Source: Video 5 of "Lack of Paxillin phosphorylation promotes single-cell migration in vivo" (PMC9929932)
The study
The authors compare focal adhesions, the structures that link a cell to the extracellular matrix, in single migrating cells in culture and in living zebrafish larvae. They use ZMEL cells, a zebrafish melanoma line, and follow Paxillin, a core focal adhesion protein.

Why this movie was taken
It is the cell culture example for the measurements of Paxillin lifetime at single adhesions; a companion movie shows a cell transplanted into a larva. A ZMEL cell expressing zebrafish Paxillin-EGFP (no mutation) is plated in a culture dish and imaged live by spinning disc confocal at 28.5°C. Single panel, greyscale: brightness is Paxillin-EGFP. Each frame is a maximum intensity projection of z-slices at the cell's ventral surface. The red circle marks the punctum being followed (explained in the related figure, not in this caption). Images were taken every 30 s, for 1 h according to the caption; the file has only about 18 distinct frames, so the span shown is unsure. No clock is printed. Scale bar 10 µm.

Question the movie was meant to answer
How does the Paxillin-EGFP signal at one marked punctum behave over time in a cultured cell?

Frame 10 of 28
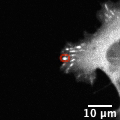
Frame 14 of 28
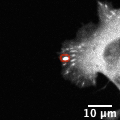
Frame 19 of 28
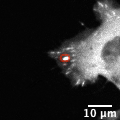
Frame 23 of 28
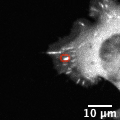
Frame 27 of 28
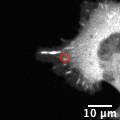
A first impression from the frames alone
Separate streaks become a nearly continuous ~8 µm adhesion that lengthens at its leading end. Seen: distinct collinear streaks at frames 19-21 look continuous by frame 23, the older part brightens in place, and a new bright segment is added in front at frames 24-27. The result is several times longer than the 2-3 µm streaks elsewhere. Known: adhesions can grow along stress-fibre templates, often with elongation toward the cell centre. Inference: stepwise addition at the front along one actin bundle would be a different geometry. Optical blur could hide gaps between the segments.

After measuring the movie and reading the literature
Adhesion builds forward along a thin cell finger
In one crawling melanoma cell, small attachment spots appeared one after another outward along a single thin finger-like line, then brightened in place and partly blended into one streak about 9 µm long, resembling a process already described for finger-like extensions in other cells.

Two limits come first. Everything here rests on one long streak in one cell, and none of the four other movies opened shows the same sequence. Actin, membrane and force were not imaged with it, so no cause is tested.

A cell crawling over a dish grips it through focal adhesions, which usually start small near the front edge and lengthen toward the cell centre. The first reader noticed one that seemed to lengthen outward. The pixels confirm that. Along one straight line, paxillin spots appear in outward order, about 2 µm apart. From frame 19 they hold position to about a pixel and brighten where they formed. The rear stays at x=60-63 while the front moves from x=56 to x=40. Thresholded length reaches 9.6 µm, against mostly 2.5-5.5 µm for other discrete streaks. The gap between the two rear spots fills before clipping and more than a fixed-shape model predicts, though that model is a weak null. The gap behind the newest segment stays open. 'Nearly continuous' is fair; 'one adhesion' is not shown.

The reader's mechanism, stepwise addition along one actin bundle, is partly supported. A dim line runs ahead of the cell sheet on the same axis in frames 20-23, by up to 3.8 µm, and the next segment forms on it. That looks like a filopodium rather than a stress fibre. I first thought the advancing sheet set off the brightening. The direct test went against this: the front segment rises from 30 to 88, and a spot on a second filopodium from 57 to 185, with no sheet beside them. Further rise accompanies the sheet, in the first case strongly. The second filopodium stays short, so chaining is seen in one of two spot-bearing filopodia. A physical feature on the dish cannot be excluded.

The source paper measures only the circled punctum. Its Fig. 2C shows separate spots at 6 min and the long streak at 8 and 10 min, uncommented in the passages read; nothing was found in the review history passages.

The nearest paper opened, PMC4167701, already describes filopodium shaft adhesions that elongate along the filopodium before and while the lamellipodium passes. PMC5651867 describes repeated extension from filopodial tip adhesions in steps of about 2.4 µm, and PMC2910478 paxillin on stationary filopodia of melanoma cells. What is left as new is outward seeding joined end to end, in one example at coarse, partly saturated resolution. I score it as a new case of a known kind, of modest interest.

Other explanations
1. A string of separate adhesions that only looks joined through blur, compression and clipping (about 35% that true continuity is absent; compatible with the main explanation). For: coarse pixels, saturation from frame 24, the open dip at x=47. Against: the frame 23 filling precedes clipping and exceeds the fixed-shape model, though spots that widen would also fit.

2. Growth on a stress-fibre template toward the cell centre (about 8%). For: straight; each segment may also fill rearward. Against: rear fixed at x=60-63 while the front moves 16 px, and the line extends outside the sheet first.

3. A scratch or matrix fibre in the dish as template (about 7%). For: straight and on a fixed row. Against: no signal before the protrusion arrives, which a non-fluorescent feature would not give anyway. Not testable without transmitted light.

4. Retraction fibre or sliding older adhesions (about 3%). Against: edge protruding, segments fixed.

5. Focus or display change (under 2%). Against: flat background; the marked punctum fades while this streak brightens. The dark arrow in frame 20 is a leftover overlay away from the streak (117 pixels near row 76, column 41).

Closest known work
Nearest: PMC4167701 (opened in passages; Hu, Wehrle-Haller and Vogel 2014). Same: adhesions on a filopodium shaft elongate along its axis, starting before the lamellipodium reaches them and continuing as it passes; new clusters at their sides merge in. It cites fish fibroblast work where paxillin recruitment coincides with lamellipodium advance to and past the filopodial segment, and keratinocyte work where adhesions enlarge along the former filopodium. Differs: beta3-integrin, spreading fibroblasts; early elongation is rearward; the passages read do not describe several segments added outward and joined end to end. That is what remains as new, from one streak.

PMC5651867 (opened in passages). Same: a filopodial tip adhesion starts a second extension, in steps of about 2.4 µm, near the 2 µm spacing here. Differs: myosin X-induced, direction changes, no joined adhesion.

PMC2910478 (opened in passages). Same: paxillin, talin and vinculin on stationary filopodia of B16F1 melanoma cells. Differs: no serial growth in those passages.

PMC6345628 (search abstract only): adhesion proteins at filopodium tips and shaft subdomains.

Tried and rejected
My own claim that the arriving lamellipodium starts the brightening: rejected, both filopodial adhesions brighten first with no sheet beside them. Automated streak census: failed its positive control, discarded. Fixed-shape spot model as a blur-only null: under-predicts the frame 23 gap, unusable after clipping; it also fits frame 21 from frame 20 only moderately (rms 14 against 8), so it is a weak null. Drift: none that matters. A first search box for the upper spot missed it, corrected in a check. Two lower streaks look like spikes in frames 20-21 but formed inside the sheet before the edge drew back, and stay short, so they are not counted as filopodial. V6: finger ahead of the marked adhesion stays dim, adhesion short. V4: short adhesions only. V3: collinear tail segments persist without becoming one bright streak, but one punctum was bleached on purpose. V2 and V7 not opened.

